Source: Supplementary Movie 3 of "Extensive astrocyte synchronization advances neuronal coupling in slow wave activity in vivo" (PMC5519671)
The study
The authors use a transgenic rat line carrying the calcium sensor GCaMP2 under the CAG promoter, expressed in astrocytes and interneurons, to study how astrocytes and neurons act during slow wave brain activity. Before imaging living animals, they test the sensor in cultured brain slices with drugs.

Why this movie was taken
It is one of three drug tests of the sensor. An organotypic hippocampal slice culture, made from 6-day-old rats, receives 10 µM ionomycin (a calcium ionophore) and 10 mM EGTA (a calcium chelator). Single panel; green is GCaMP2 fluorescence, brighter when calcium inside the cell rises. There is no second marker, so astrocytes and interneurons cannot be told apart by colour. Imaging was confocal or two-photon; which one is not stated for this movie. Frame interval and times of drug addition are not given, and no clock is printed. The lower part of the last frame is black, probably an incomplete scan. Scale bar 50 µm.

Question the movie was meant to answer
Does GCaMP2 fluorescence in the slice change when ionomycin and EGTA are applied, and if so how and in which cells?

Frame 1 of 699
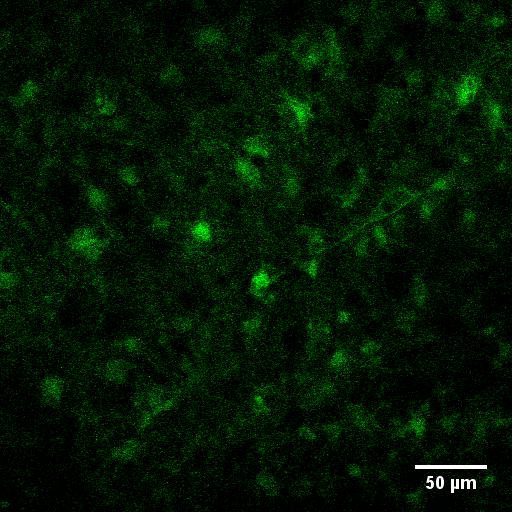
The slice is a living hippocampal network in which astrocytes and interneurons carry GCaMP2, a calmodulin-based sensor that fluoresces more strongly when it binds cytosolic calcium. Resting cells hold cytosolic calcium near 50–100 nM (about 60 nM in hippocampal astrocytes, PMC7068654), roughly ten-thousandfold below the fluid outside, by pumping it out across the plasma membrane and into the endoplasmic reticulum. Ionomycin bypasses this control by carrying calcium across membranes, from outside and from internal stores, so it should raise the signal in any cell with working sensor, whatever its receptors. EGTA stays largely extracellular and binds calcium there, removing the inward gradient; with ionophore present, cells should then lose calcium.

The cells now look mostly near rest, probably before any drug acts. Scattered somata about 10–20 µm across glow weakly above a dim felt of fine processes, and a few are brighter. Those few could hold more calcium or simply more sensor, which one frame cannot separate. Some cells have irregular, bushy outlines that suggest astrocytes. A thin process about 90 µm long divides around a dark oval roughly 30 µm long; it is probably the labelled rim of an unlabelled neuron and its dendrite, or of a small vessel, rather than a single neurite. Rounded dark gaps elsewhere are probably cell bodies with little sensor, perhaps pyramidal neurons.

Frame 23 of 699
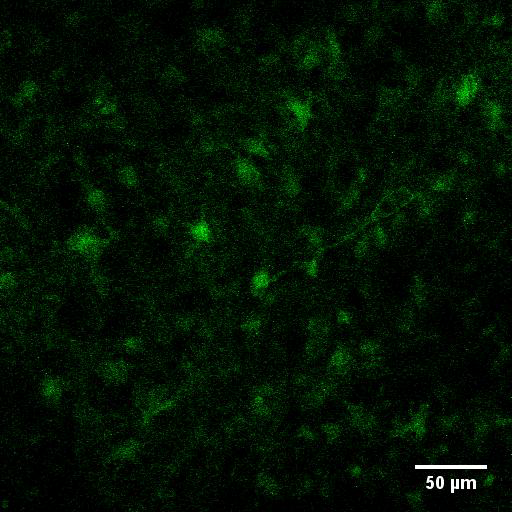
The cells are still holding cytosolic calcium near rest, with no sign yet that ionomycin has opened their membranes to it. An ionophore should lift the signal in sensor-bearing cells broadly, but no soma brightens here. The same cells stay brightest, while nearly all somata dim gradually by about 15% and the surrounding felt of processes by somewhat more. A shared loss of this kind fits bleaching of GCaMP2 better than calcium leaving particular cells, though a small fall in resting calcium or a slight focus change cannot be excluded. The steady ranking of the bright cells makes a brief calcium transient less likely in them; they probably carry more sensor or have a higher sustained calcium level.

The long process keeps its loop around the dark oval, and its thin tail still runs toward small somata and a bright soma beyond them. Its visible path varies a little from frame to frame, so slight focus shifts probably explain this better than growth.

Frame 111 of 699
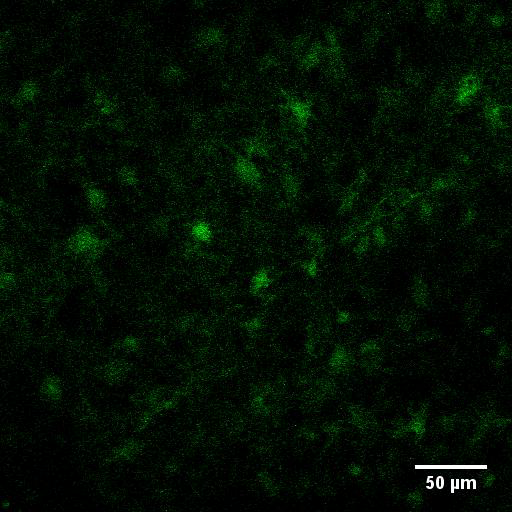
The cells still show no ionophore response: calcium seems to stay near rest, and the same somata remain brightest with none rising lastingly. The shared dimming continues to about frame 45, recovers slightly by about 85, and is followed by a small drop of about 10% between frames 99 and 113 in most somata and the felt together. Bleaching alone would not recover, so a slight change of focus or excitation probably contributes. EGTA could also lower the signal by weakening resting calcium entry, but a dip this small and shared does not require it, and no front crosses the tissue to mark drug arrival.

Changes in cell outline support a slight focus shift. The tail of the long process loses its visible link to the bright soma, while the two strands around the dark oval persist, so the tail has probably left the optical plane rather than retracted. One bright soma shows a small darker spot inside it, probably a nucleus or large organelle with less sensor; calcium leaving only that spot is less likely.

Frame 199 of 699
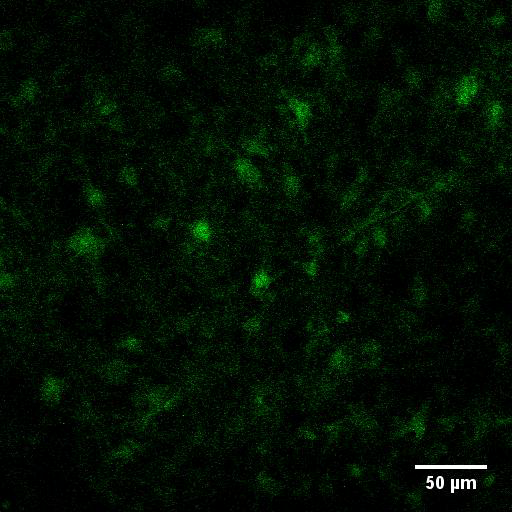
Most cells still hold their calcium near rest, and no general response shows that ionomycin is carrying calcium into them. The earlier dimming of somata and surrounding processes has levelled off since about frame 111. That weakens the idea of a continuing calcium loss to EGTA and makes steady bleaching a less complete explanation; an early loss of easily bleached sensor or a change of focus that has since eased fits better.

A few dim somata, mainly in the lower part of the field, are 20–25% brighter by frame 199 than around frame 165, while the median cell gains only about 4%. This could be a first small calcium gain or a slight focus change, and it is too weak to choose between them. The two strands of the long process still part around a dark oval and rejoin, and small changes in their sharpness support slight movement through the optical plane. So far the slice serves as a baseline, against which an ionophore response should appear as a sustained change across many cells.

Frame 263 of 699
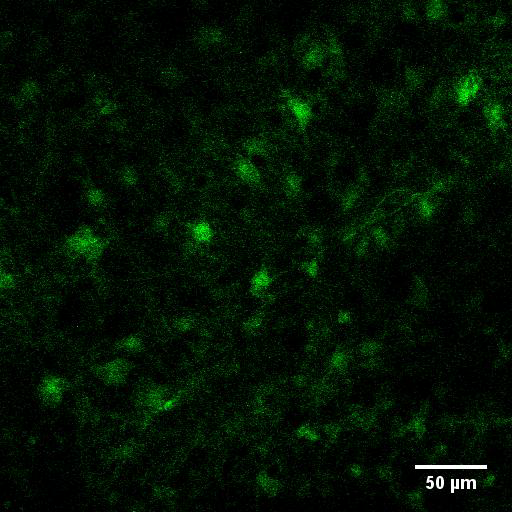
The cells are starting to gain calcium together, and this gradual, widespread rise is what an ionophore reaching the tissue should produce. Between frames 199 and 263 about three quarters of the somata brighten, by 17% in the median cell, and very few dim. A broad soma toward the lower left and its neighbour at the edge of the cluster lead, with gains of about 60–80%, but the upper right soma, the cell near the top and the bushy left-hand cell also gain roughly 35–50%. The small spot beside the slanting process strengthens with its neighbours.

The start is uneven: a star-shaped cell at the lower right and several weak left-hand somata have not yet changed. Uneven drug penetration, or differences in how well cells pump calcium out, could stagger them, and no clear wavefront crosses the field. A focus change is a poor explanation, because cells in many places brighten without a general sharpening and keep their positions. The drug's arrival is not marked, so ionomycin is the probable cause rather than a demonstrated one.

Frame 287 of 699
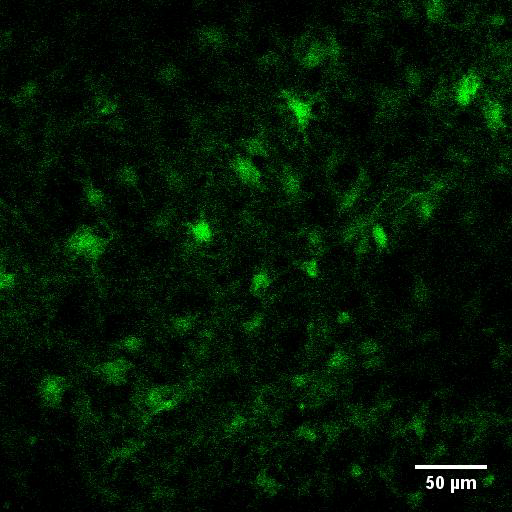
Nearly all cells are now gaining calcium, which fits a general ionophore load, and one cell adds brief pulses on top of it. Of the somata that can be followed, almost nine in ten brighten between frames 263 and 287, by about 17% in the median cell, and the felt brightens with them. The patchy rise seen before has therefore spread, as expected if ionomycin is acting.

Beside the long process, a compact oval soma about 15 µm long is faint at first, brightens about two and a half times by frame 275, falls most of the way back by frame 283 and is bright again at 287. The somata right next to it show no matching flash, so a focus shift is an unlikely cause. The lower central soma and a broad soma at the lower left also peak near frame 275 and then decline. The falls mean that pumps can still clear calcium in these cells, so any ionophore load is still partial. Store release triggered by rising calcium, bursts of firing in an interneuron, or spontaneous activity could each give such pulses, and without a time scale they cannot be separated.

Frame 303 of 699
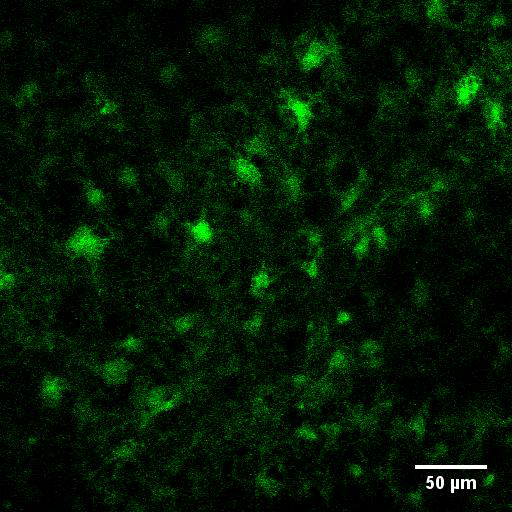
The general calcium gain continues while individual cells pulse within it. Almost all somata brighten again between frames 287 and 303, by about 14% in the median cell, and the felt rises with them, so a slice-wide load consistent with ionomycin is now clear. The brightest somata are close to the top of the recorded range, which hides how far they really rise.

The compact oval soma holds its pulse through about frame 295, then falls back to a moderate level by frame 301, well above where it started. As it fades, a weak soma about 15 µm away doubles between frames 297 and 301. Opposite changes in two such close cells fit separate calcium signals better than a shared focus shift. The first cell may have excited the second through synapses, gap junctions or released ATP, but one sequence cannot distinguish this from coincidence. Farther up, a broad soma also climbs steeply from about frame 297 to 303, faster than the cells around it, so it is probably having a transient of its own. Such cells still move calcium quickly through stores or channels while their baseline rises.

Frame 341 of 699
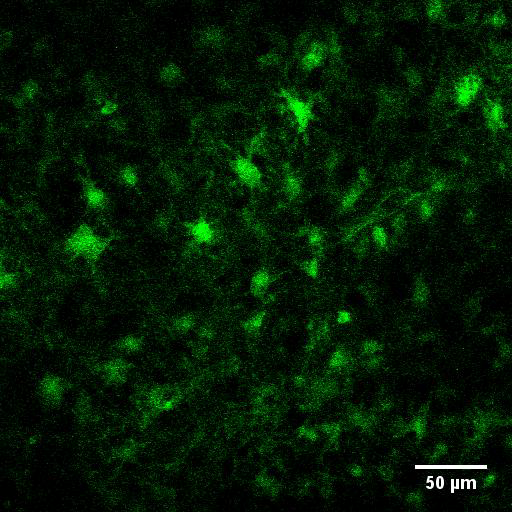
The cells are approaching the peak of a shared calcium load. Most somata brighten further between frames 303 and 341, though more slowly than before, and the median cell is now about twice its level before the rise. Cells that lagged, including the star-shaped cell at the lower right, have joined. A sustained gain in nearly every sensor-bearing cell is what ionomycin should produce, and the slowing could mean that pumping has nearly balanced entry or that bright cells are reaching the top of the recorded range.

Pulses still ride on this load. On the left, two small somata about 28 µm apart brighten together near frames 325–331; the one nearer the centre then stays high, while the other drops by frame 335 and is bright again at 341. The broad soma near the top falls after frame 303, peaks again near 325 and recovers by 341, and beside the long process the second cell of the active pair is faint at 309, bright by 331 and faint at 341. Their repeated recovery shows that these cells still clear calcium. A shared synaptic input or glial coupling could link the left-hand pair, but one joint event cannot show it.

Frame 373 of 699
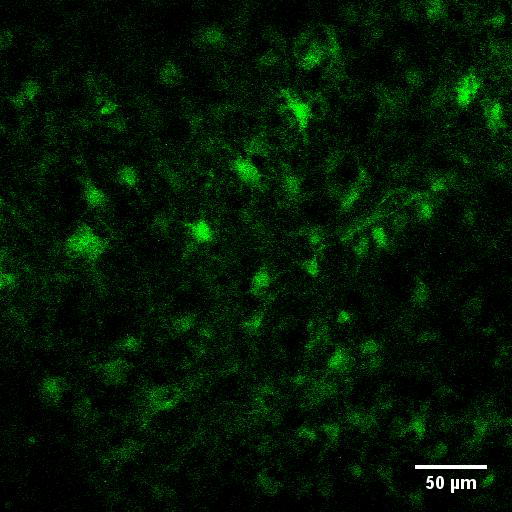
The shared calcium load reaches its peak and begins to reverse. The slice is brightest near frame 349, with almost every soma more than 20% above its level before the rise and none below it, and this level holds to about frame 361. From about 365 the somata and the felt start to dim together, and by 373 nearly all are below their peak, by about 15% in the median cell. A plateau fits calcium entry balanced by pumping. The turn probably marks EGTA beginning to remove calcium outside, so that it can leave through the ionophore and the pumps, although pumping alone could also begin to win.

Beside the long process, the second cell of the active pair rises again from frame 341 to about 353, stays moderately bright to 367 and then declines with the others, while its compact oval partner stays bright until the general decline. The small spot by the slanting process and the broad cell near the top fade with the rest. Cells keep their places and outlines as they dim, so loss of calcium explains this turn better than a change of optical plane.

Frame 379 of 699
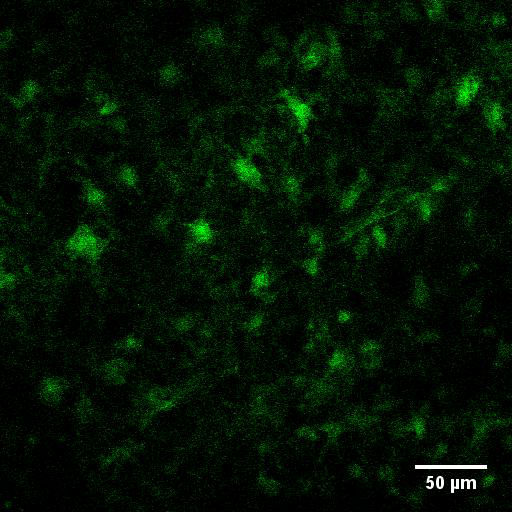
The cells are now losing calcium rapidly and together. Within these six frames nearly every soma dims, by about 17% in the median cell, and the felt falls at least as much; none brightens. Left-hand, central and upper somata and both cells of the active pair all take part, which points to a cause acting on the whole slice. EGTA lowering calcium outside is the most likely one: ionomycin would let calcium run outward and the pumps would add to it. The fall is much faster than the preceding rise, as might be expected once the ionophore is already in the membranes.

The lower strand of the long process stands out more as the haze of labelled processes around it fades, and a small depth change may help. Such a change alone would not dim cells throughout the field while their outlines stay in place. The upper right soma keeps a darker interior, probably its nucleus.

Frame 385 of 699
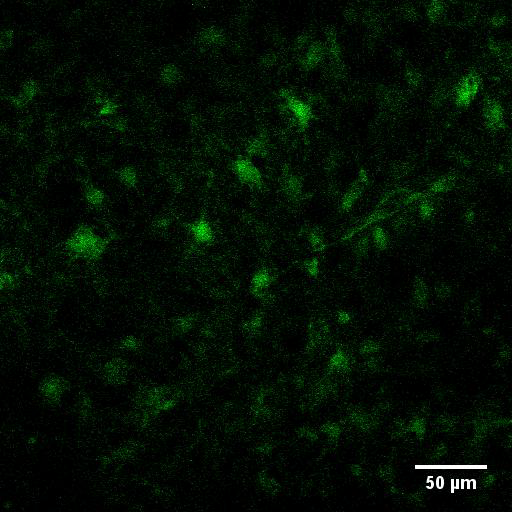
The slice-wide calcium loss continues at full speed. Every soma that can be followed dims between frames 379 and 385, by about 23% in the median cell, and the felt fades with them. The median cell has lost nearly half of its peak signal and is back to about the level it had before the rise. Calcium leaving through ionomycin and the pumps once EGTA has removed the outside supply would explain why cells of different shape and brightness fall together. Bleaching would not be expected to begin so abruptly after a long bright plateau.

The tail of the long process becomes easy to follow past the active pair toward two small somata. Its own signal falls too, but less than the haze around it, so it gains contrast rather than length, perhaps with a slight depth change. Passing close to the small somata does not show that it contacts them. The active pair dims like its neighbours, so it gives no evidence of a new pulse.

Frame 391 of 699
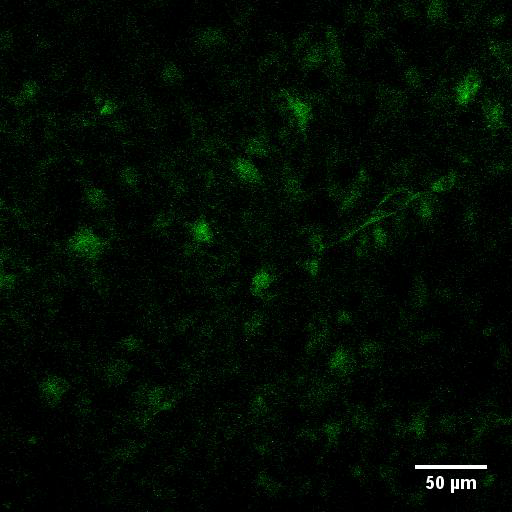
The cells keep losing calcium and now drop below the level they held before the rise. Nearly all somata dim again by frame 391, by about a quarter in the median cell. The weak left-hand somata and the pair beside the long process fall fastest; the compact central soma also loses about a quarter, and the soma below it about 15%. Falling through the earlier baseline means more than the end of an ionomycin load: resting calcium itself is probably being withdrawn, as expected when EGTA holds outside calcium very low and the ionophore lets cells empty toward it. The slower cells may have stronger buffering, more sensor or better focus.

The two strands of the long process look crisp, parting around the dark oval and joining into one thin line toward the small somata. They dim less than the surrounding felt, so they stand out, and a small depth change may add to this. Movement alone does not account for a loss shared by cells across the whole field.

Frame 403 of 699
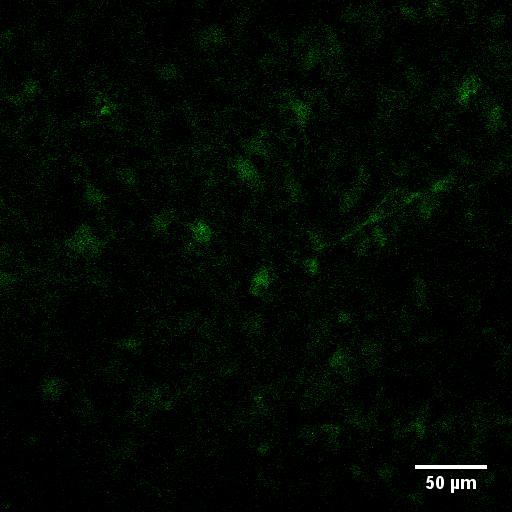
The cells have lost most of the calcium-dependent signal they gained and much of what they had at rest. The general dimming continues through frame 403, where the median soma is at about half its level before the rise and a quarter of its peak. Central, left-hand and upper somata, the felt and the long process all fall, and most somata keep their position and outline as they fade, which a focus shift explains poorly.

A broad rise followed by a fall below baseline fits ionomycin loading followed by EGTA depletion. In heart slices from rats with the same GCaMP2 construct, 10 µM ionomycin overloaded cells with calcium and 10 mM EGTA depleted them (PMC4522653). Here neither addition is marked, so the match is an inference. Acidification, which EGTA can cause as it binds calcium and which dims GFP-based sensors, could add to the fall. Some movement persists: the upper strand of the process blurs while the lower remains traceable, and a faint soma beside the central one becomes relatively clearer because it fades less than its neighbours.

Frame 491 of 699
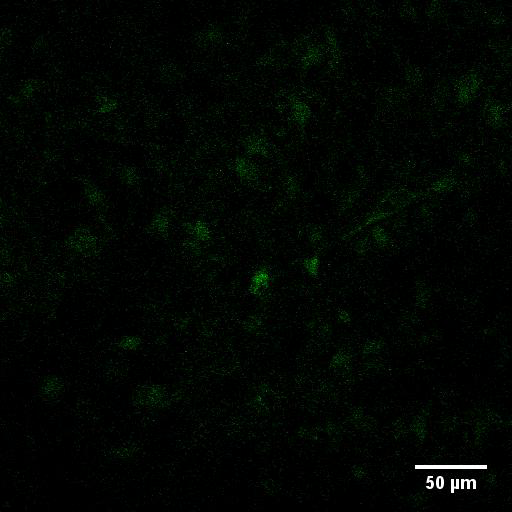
The cells finish emptying and settle at a low calcium level. The general fall slows after frame 403 and ends near 419–431; from there to 491 the median soma changes by only a few per cent. It now sits at about 37% of its level before the rise and under a fifth of its peak. With EGTA holding outside calcium low and ionomycin bridging the membrane, cells would be expected to settle at such a floor, where GCaMP2 is close to calcium-free and still fluoresces weakly.

The lower central soma and the small angular soma near the end of the long process keep about 70% of their earlier signal, far more than their neighbours. They could hold more calcium, carry more residual fluorescence that does not depend on calcium, or lie better in focus. The long process nearly vanishes by frames 433–447, then returns as two strands around the dark oval, so the tissue shifts slightly in depth and this may account for some differences between cells. The active pair shows no clear new pulse, as expected if its stores are also depleted, though that is a guess.

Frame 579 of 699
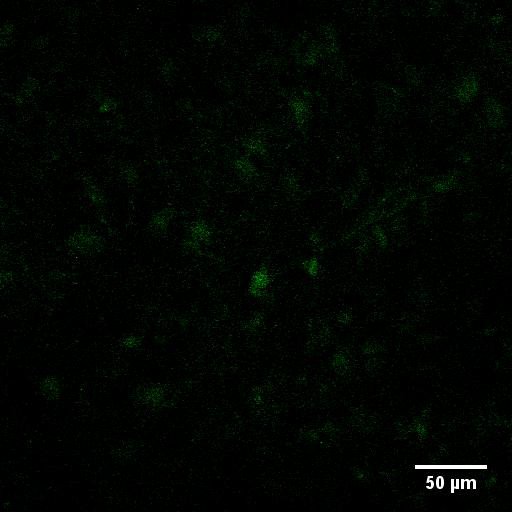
The cells hold the low GCaMP2 level they reached earlier, so calcium entry and export appear close to balance at a depleted level. From frame 491 to 579 the same somata remain visible in nearly the same order of brightness, and the median soma loses only about 9%, most of it in a brief shared dip near frame 571 that probably reflects focus or excitation. No broad gain returns. The lower central soma and the small angular one near the long process are still brightest. The active pair shows no pulse, in contrast to its repeated pulses during the general rise, which fits depleted stores or a lack of calcium to refill them.

The long process outlines the dark oval clearly around frame 535 and is diffuse by 579, so the tissue still moves slightly in depth. Calcium-free GCaMP2 still fluoresces weakly, so cells rich in sensor could stay visible even after losing most of their calcium. The plateau lies well below the level before the rise, so it is not simply a return to the untreated resting state.

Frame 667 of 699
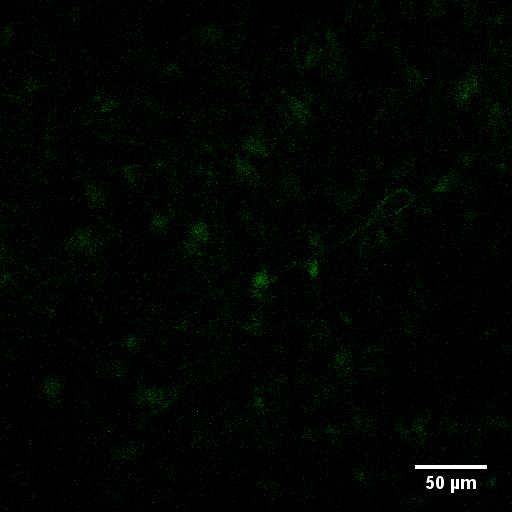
The cells still hold their low GCaMP2 level, with no rise that would mark calcium returning to them. The lower central soma and the small angular one stay brightest, and the active pair shows no pulse. Somata and felt brighten slightly together near frame 595, then weaken until the median cell at 667 is a little dimmer than at 579. Swings shared by all cells fit small focus or excitation changes; slow bleaching or a little further calcium loss to EGTA could explain the remaining fade, and the fade alone cannot tell them apart.

The strands beside the active pair close into a loop at their upper end, clear around frame 595 and again at 667, about 30 µm long and tapering to a thin tail. With the labelled haze around it nearly gone, the loop is easier to recognise as the rim of an unlabelled neuron and the base of its dendrite, or of a small vessel wrapped by astrocyte processes. Its rim stays visible as many somata fade, perhaps because dense membrane there carries much sensor.

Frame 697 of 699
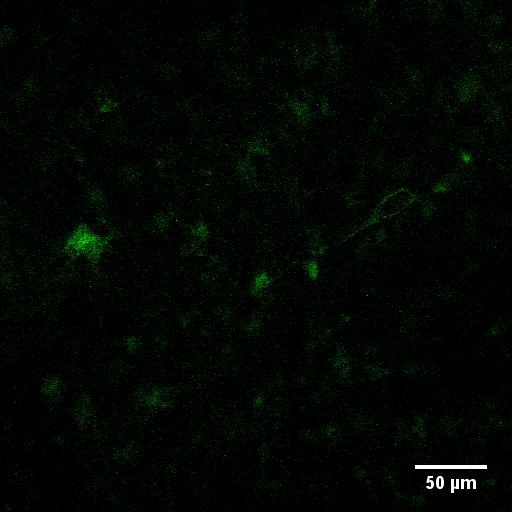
One broad left-hand cell now takes on a large calcium load, the strongest proportional rise of any cell since the slice emptied. It begins to brighten by frame 681, climbs steeply by 687 and reaches about five times its depleted level by 697, above its level before the general rise but below its earlier peak. Short processes emerge around its soma and give it a bushy, astrocyte-like outline. Its close neighbours barely change, so focus alone is an unlikely cause. A small soma beyond the upper end of the loop also brightens nearly fourfold from about frame 681.

Most other somata and the felt gain a little as well, about 20% in the median cell, so calcium may be starting to return across the slice, with focus or excitation as an alternative for that small shared part. Store release, calcium leaking back past the EGTA, or a change of bath could each explain it; the frames cannot decide. The bushy cell's recovery shows that its sensor still works, so bleaching did not cause most of its earlier loss. The loop and its tail sharpen, so some depth movement persists.

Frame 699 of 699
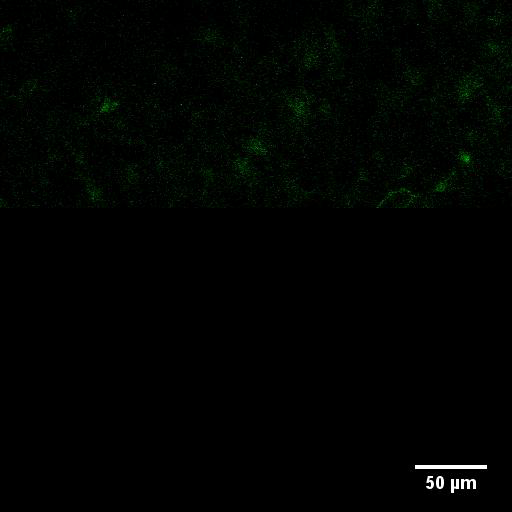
The cells that can still be seen continue a slight gain in GCaMP2 signal, but calcium stays far below its earlier peak as the movie ends. The upper part of the slice brightens by a few per cent over each of the last few frames, and the small soma beyond the loop stays bright, so its late rise persists. A gain this small could be calcium returning slowly or a change of focus or excitation. The scan stops at the loop, so the strongly loaded, astrocyte-like cell is not sampled and its calcium cannot be followed; the blank area does not mean that calcium was lost there.

Overall, GCaMP2 reports a slow rise to about twice the resting level in nearly all cells with local pulses on top, then a rapid fall to well below rest, a long low plateau and a late rise that is strong in only two cells. This sequence fits ionomycin loading followed by EGTA depletion. The additions are not marked, so that assignment remains an inference, and focus drift and bleaching account for only a small part of the changes.

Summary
Astrocytes and interneurons in this slice report cytosolic calcium through GCaMP2. Pumps keep that calcium low; ionomycin should let it cross membranes, and EGTA should remove the outside supply. Somata first dim together by about 30% and level off by about frame 111. A few dim cells brighten from about 200, and from 230 to 349 nearly all cells follow: the median soma doubles, and 111 of 113 gain more than 20%. No clear wavefront crosses the field. During this rise single cells pulse, such as a compact soma near frames 275 and 287 and its neighbour near 301.

The slice stays brightest from about 349 to 361. From about 365 all cells lose signal, half of it by about 385–390, and they settle by about 419–431 at roughly 37% of the level before the rise and under a fifth of the peak. They stay low until a bushy cell and a small soma brighten from about 681, with a slight gain elsewhere. The last scan stops above the bushy cell.

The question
Yes. GCaMP2 fluorescence rises about twofold and then falls well below its starting level, in nearly every labelled cell and in the felt. The rise fits ionomycin and the faster fall fits EGTA, as reported in heart slices with the same sensor construct (PMC4522653). The fall is too fast and follows too sharp a turn for bleaching, and cells keep their outlines, so focus drift explains only a small part. Addition times are missing, so the assignment rests on direction and order. In the ATP movie from the same study a broad rise is followed by return to about baseline rather than below it, which supports a separate calcium-withdrawal step here. Acidification by EGTA could add to the dimming. Astrocytes and interneurons cannot be separated.

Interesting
First, several cells pulse during the general rise, and two somata about 15 µm apart beside the looped strands change in opposite directions around frames 295–301. Pulses cease once the cells are depleted. A partial ionophore load may trigger store release, or the cells may be active on their own. I am confident of the pulses, but not of a link between the two cells. Faster imaging with cell-type markers, then thapsigargin and blockers of synapses, gap junctions or ATP receptors, would test it.

Second, the lower central soma and a small angular soma keep about 70% of their earlier signal at 491, against about 37% in the median cell. They may keep more calcium, carry calcium-independent fluorescence or lie better in focus; my confidence in a calcium difference is low. A calcium-insensitive reference fluorophore and depth stacks would separate these.

Third, one bushy left-hand cell brightens about fivefold from 681 to 697 while its neighbours barely change. It probably regains calcium, and this shows that its sensor had not been lost. I am fairly sure of the rise, not its source. Emptying stores with thapsigargin beforehand, with timed drug addition and an astrocyte marker, would test this.

